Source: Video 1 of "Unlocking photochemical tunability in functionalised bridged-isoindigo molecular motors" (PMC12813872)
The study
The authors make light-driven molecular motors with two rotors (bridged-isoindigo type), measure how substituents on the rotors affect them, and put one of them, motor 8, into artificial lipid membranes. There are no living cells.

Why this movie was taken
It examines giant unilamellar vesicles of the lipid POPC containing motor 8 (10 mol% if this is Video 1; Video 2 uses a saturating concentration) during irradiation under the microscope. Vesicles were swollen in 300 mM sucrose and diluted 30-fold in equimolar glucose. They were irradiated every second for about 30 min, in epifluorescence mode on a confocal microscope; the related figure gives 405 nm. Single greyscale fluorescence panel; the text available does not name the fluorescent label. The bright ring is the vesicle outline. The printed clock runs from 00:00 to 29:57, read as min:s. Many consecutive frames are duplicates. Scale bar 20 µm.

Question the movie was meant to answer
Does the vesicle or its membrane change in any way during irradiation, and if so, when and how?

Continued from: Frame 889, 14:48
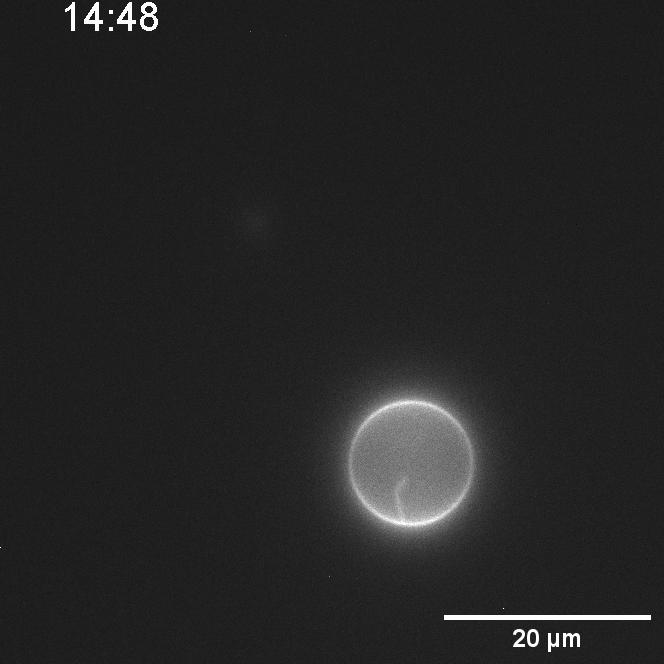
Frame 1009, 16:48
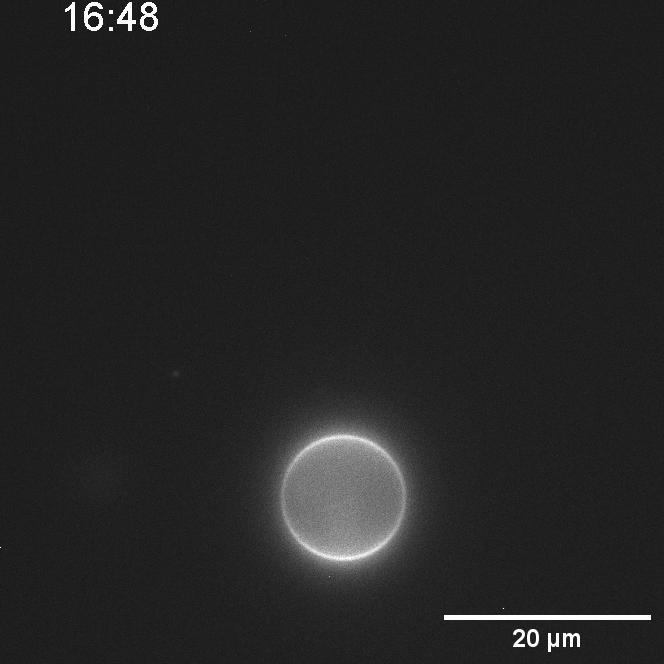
The vesicle's bilayer stays quiet and taut for two more minutes of irradiation. Its outline now varies by less than 10 nm, at the measurement limit, instead of the 70 nm before 14:20, around a diameter of 11.7 µm. The area that left the undulations has not returned, which fits lasting storage in internal tubules.

Two membrane pieces now show together repeatedly. The bent strand at the lower rim is gone by 15:09, but at 15:21 two strands meet near the lower side rim. At 16:15 a straight strand of about 4 µm lies in the upper lumen with a bright spot about 4 µm from its far end, and at 16:39 a spot lies beside a wavy strand of about 3.5 µm. Two tubules, each tilting through focus, explain this most simply; one long tubule crossing focus twice remains possible because both roots are not seen at once. None is clear at 16:48, which does not show reabsorption.

The vesicle slows from about 0.2 to 0.06 µm/s by 15:48, then turns sideways at roughly 0.1 µm/s. This fits changing chamber flow or stage movement and gives no sign of motor propulsion.

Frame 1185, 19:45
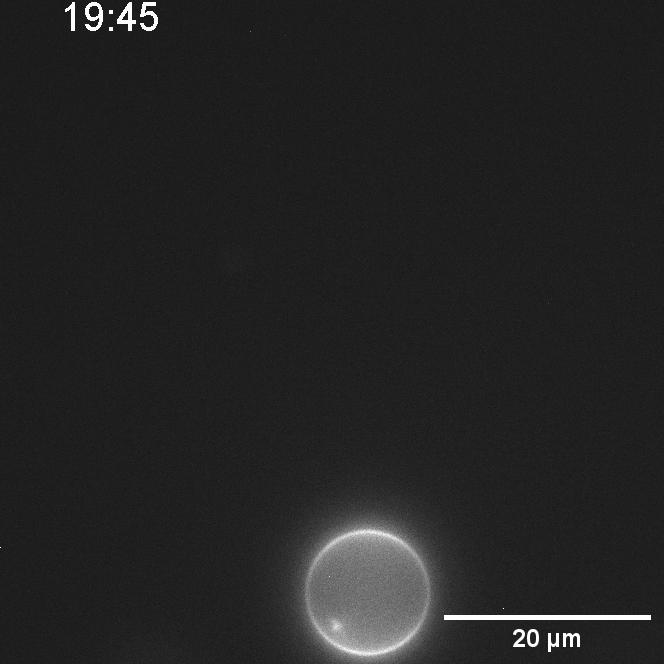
The vesicle clearly holds two internal membrane tubules. At 17:33 and again at 17:51 a strand of about 5–6 µm runs inward from the side rim while another of about 4 µm rises from the lower rim, so both attachment regions are in view together. Pairs return in about half the frames after 18:00, for example at 18:48, at 19:12, where two strands of about 5 µm lie apart, and at 19:24, where two lie nearly parallel. A single tubule would need both ends fixed to the rim and roughly 10 µm of length, with its middle hidden in several different configurations, so it is now unlikely.

No single strand clearly exceeds the 6–7 µm seen with one tubule, so the extra membrane is mainly a second tubule and not elongation of the first. Motor isomerisation or photo-oxidation could have supplied it. By 19:45 only a bright spot remains, 1.5 µm inside the rim: probably curled or end-on strands, not proof of retraction.

The bilayer stays a quiet 11.7 µm sphere, its flicker at the 10 nm measurement limit, so little spare area remains in its outline. The vesicle's slow drift, with one faster 4 µm step by 18:15, suits uneven flow or stage movement.

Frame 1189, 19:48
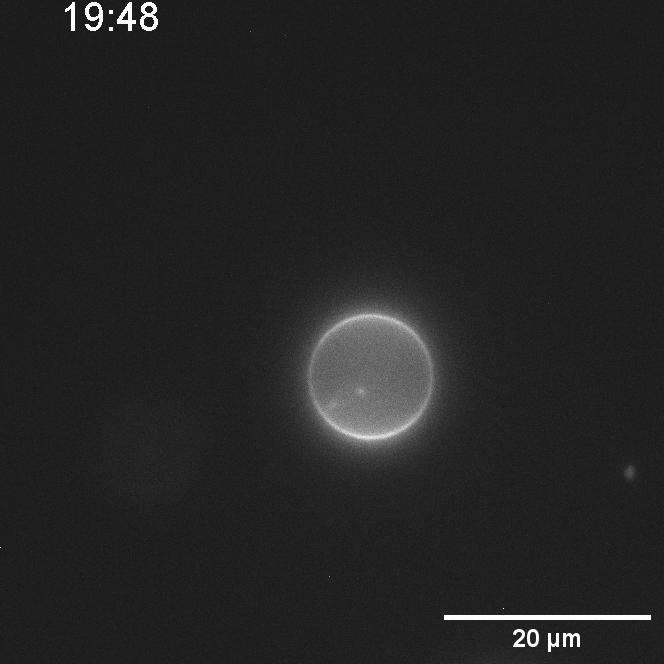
The vesicle's internal membrane is still present and mobile. The single spot 1.5 µm inside the lower side rim at 19:45 has given way to a fainter patch at nearly the same place, plus a sharper spot about 3 µm further in, toward the centre. These may be the two tubules seen earlier, now separating in projection, or one tubule arching through focus and visible only where it crosses the plane. Either could result from thermal bending within 3 s, which supports the curled or end-on reading at 19:45. Three seconds of change does not show growth.

The bilayer stays a quiet sphere about 11.7 µm across.

The vesicle shifts about 21 µm, far faster than its drift, which suggests stage recentring. A small object appears beside it where such a shift would bring one into view. The lower pole now outshines the upper more strongly; such a rapid change with position suggests uneven illumination or focus, not lipid rearrangement.

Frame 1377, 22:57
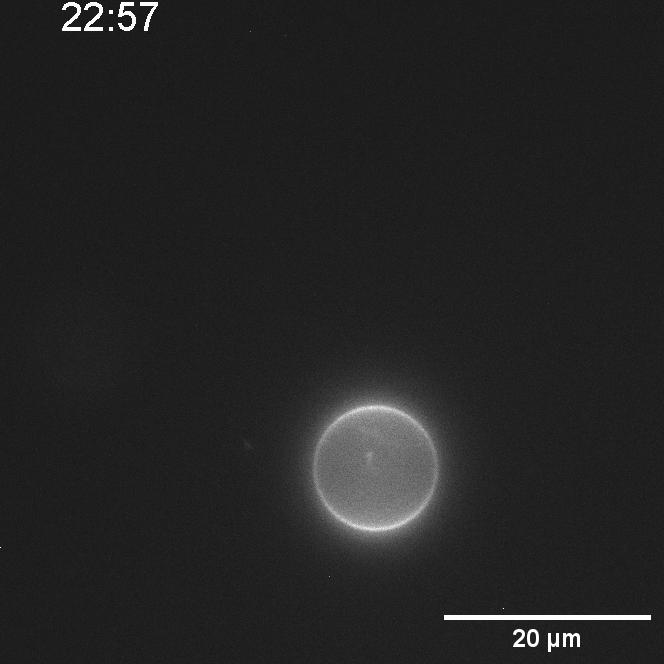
The vesicle's two internal tubules are now seen side by side. From 20:39 to 21:09 two strands, each about 3–5 µm long, repeatedly lie in the lower lumen, one meeting the lower rim and the other the lower side rim; at 20:48 and 21:00 both contacts show in one frame. They bend independently, crossing near their tips at 21:03, which is hard to reconcile with one folded strand. Two pieces also show at 21:24, 21:42 and 22:03. In other frames one or both leave focus: only faint patches remain at 21:21 and nothing clear at 21:54. At 22:24 about 5.5 µm of strand bends inward from the upper rim, and by 22:57 a piece about 1 µm long and a diffuse patch nearer the rim remain.

Neither strand is longer than the single one at 02:36, so each has kept its length while their number has doubled. The roots wander round the rim, as expected in fluid POPC or a slowly rolling vesicle.

The bilayer stays a quiet 11.7 µm sphere, its flicker still at the 10 nm limit. The vesicle moves only 1–3 µm per half-minute, within thermal diffusion, but its 9 µm net displacement suggests weak flow as well. Its poles become more evenly bright as it moves, again consistent with uneven illumination.

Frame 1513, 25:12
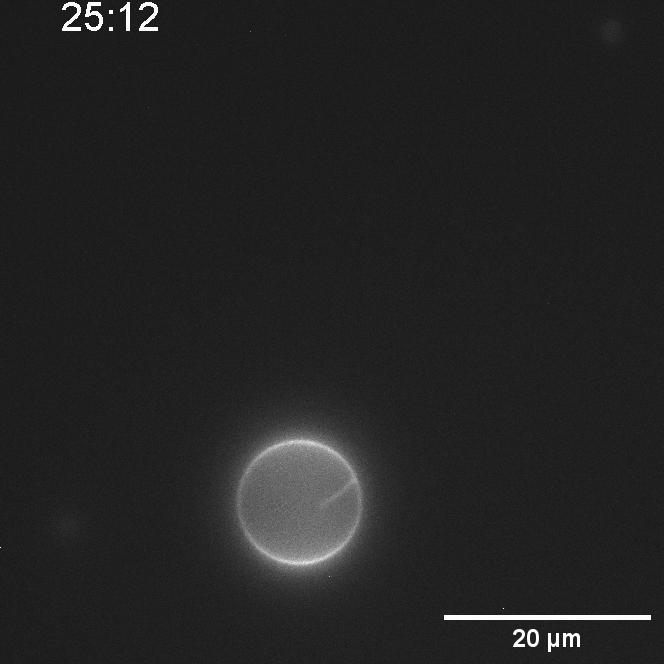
The vesicle's two internal tubules stay in view together for most of the second half of this interval. At 24:03 two curved strands appear, about 3.5 µm long in the lumen and about 5 µm long beside the side rim, and pairs of pieces persist in most frames to 24:36. At 24:48 a wavy 6.5 µm strand reaches the side rim, with a 2 µm piece near its inner end. The straight 4 µm strand meeting the rim at 25:12 supports attachment to the bilayer, and its shorter visible length need not mean retraction. From 23:09 to 23:24, by contrast, only dots or faint smears are seen, so disappearance from the focal plane is common.

Motor isomerisation or photo-oxidation could have supplied this area. If strand brightness scales with membrane area, the tubules are only about 0.04 µm in radius, so 10 µm of tubule would use about 0.6% of the vesicle's area, which fits an unchanged diameter. The outer bilayer stays quiet, its flicker at the 10 nm limit, so any new area must be small or go straight into the tubules.

The vesicle drifts 8 µm in steady small steps, suggesting weak flow; a blurred neighbour moves differently, arguing against simple stage drift.

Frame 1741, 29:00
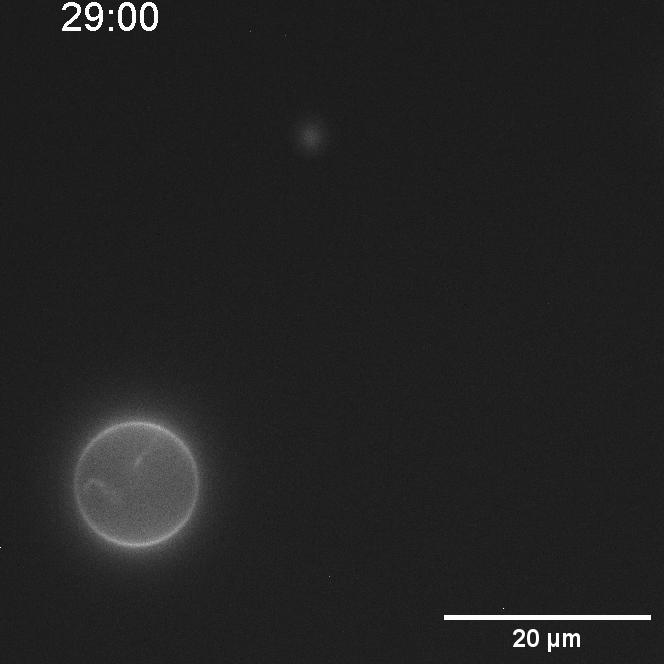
The vesicle keeps two internal membrane tubules, and at least part of one is now always in focus. Two separate pieces show in about two-thirds of frames after 26:00. At 27:45 and 27:48 one strand of about 5 µm runs inward from the upper rim while another of about 5 µm reaches the lower rim, and at 28:30–28:36 strands of about 4–5 µm enter from opposite sides. Together they now reach about 10 µm, somewhat more than in most earlier pairs, which may mean slow lengthening but could also reflect tubules lying closer to the focal plane.

No such pair appeared in the first 14 min, when one strand was seen often, so stored inward membrane has very probably increased under light, whether through motor isomerisation or lipid photo-oxidation. There is no dark or motor-free control here. The 6.5 µm strand lying along the side rim at 28:21 shows how easily a tubule can be overlooked.

The bilayer stays a quiet 11.6–11.7 µm sphere, as expected if extra area sits in thin tubules. A small bright body passes beside the lower rim at 26:30 and moves away; it approached from outside, so it is not a bud. The vesicle drifts about 16 µm sideways, its neighbour later moving the same way but faster, consistent with chamber flow.

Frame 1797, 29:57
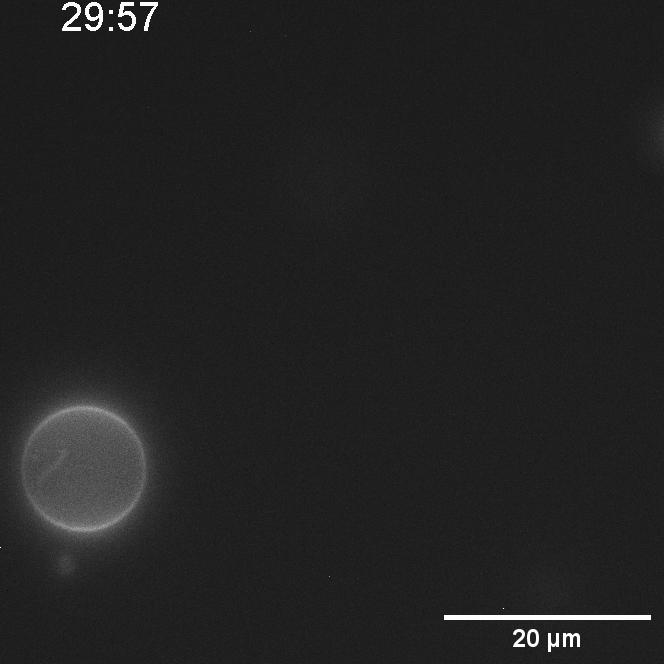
The vesicle ends half an hour of irradiation as a closed, quiet sphere about 11.6 µm across, with two membrane tubules in its lumen. From 29:00 to 29:36 two pieces usually stay visible together: at 29:27 and 29:36 strands of about 4–6 µm lie near opposite rims. Single strands of about 3.5–4 µm at 29:48 and 29:57 probably mean the other has left focus. Their rapid bending fits thermal motion.

A small round body about 2 µm across, probably a tiny vesicle, arrives from outside and stops short of contact, so it did not bud from this membrane. It moves opposite to the larger vesicle's 5 µm drift, which argues against one shared flow.

Overall, the diameter changes by less than 0.5%, without rupture or outward budding. The membrane's response lies in its flicker and its interior: undulations grew for about twelve minutes, vanished near 14:21 as a second inward tubule came into view, and have not returned. This suggests that illumination slowly added membrane area which the tubules then stored. It cannot separate motor action from lipid photo-oxidation or slight loss of water.

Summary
The system is a giant vesicle of fluid POPC bilayer with motor 8 dissolved in it. Light isomerises the motor's rotors, which could add membrane area or change curvature, but lipid photo-oxidation could do the same. Balanced sugars should hold the volume steady, so spare area would have to become undulations, buds or tubules.

The vesicle keeps a mean diameter of about 11.7 µm, but its membrane passes through three states. Its outline flickers for the first few seconds, then is quiet from 00:09; a rim-rooted inward strand is first clear at 00:45 and measures 5.5 µm at 02:36. From about 03:00 to 14:18 the outline's thermal flicker grows steadily, from about 10 to 70 nm, with passing elongations of up to 3.5%, while one strand of at most 6–7 µm bends in and out of focus and its root wanders round the rim. Between 14:18 and 14:24 the flicker collapses to about 10 nm, and from 14:27 a second strand is seen. Both tubules persist to 29:57, with separate rim contacts at 17:33, 20:48 and 27:45, and the outline stays quiet. The vesicle drifts with flow and stage recentring. Its brightness follows its position in the field, with a bleaching loss of roughly 30% in all.

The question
The movie answers this partly. Yes, the membrane changes: spare area builds up as undulation for about twelve minutes and then disappears within about 6 s as a second inward tubule comes into view. The spherical outline itself does not grow: its diameter changes by less than 0.5%, and there is no rupture or outward bud. This matches the authors' description of lipid area expansion, with the new area ending up inside. In other photoswitch membranes light raises area by about 5% and shape changes appear in vesicles that already fluctuate, not in tense ones (PMC6096984).

The emergence of a tubule is never resolved in this single plane, so transfer of area is inferred from timing. The second movie, with saturating motor, supports it: one vesicle there loses its flicker at about 01:48 and then regains it over ten minutes. But it already holds a strand at 00:00, so such tubules need not come from the filmed illumination. Without dark, motor-free or photo-oxidation controls, the cause cannot be assigned to motor 8. Slight water loss would also create spare area, though the mean diameter does not fall during the build-up.

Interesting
1. The undulations rise slowly and vanish abruptly. Area may accumulate until the bilayer is loose enough for its preferred curvature to pull it into a tubule, which restores tension. I am fairly sure of the rise and collapse, less sure of the mechanism. Repeating this in the dark and without motor, with fast volumetric imaging, would test it.

2. The strands point inward, never outward. In other giant vesicles inward nanotubes were traced to lipid asymmetry between the leaflets, and store area in vesicles that look taut (PMC6081385). Here leaflet imbalance of motor or lipid, or the unequal sugars, is a guess. Swapping or matching the sugars, with and without light, would test it.

3. The strands are very thin. Their brightness relative to the vesicle's membrane suggests a radius of about 0.04 µm, thinner than the 0.1 µm I first assumed, so two tubules hold well under 1% of the vesicle's area. Their bending within seconds agrees. The estimate assumes equal dye density and ignores dye orientation, so I am moderately sure. Two opposite poles also stay brighter throughout, probably because oriented fluorophores, perhaps the motor itself, meet polarised light; rotating the polarisation would test this.

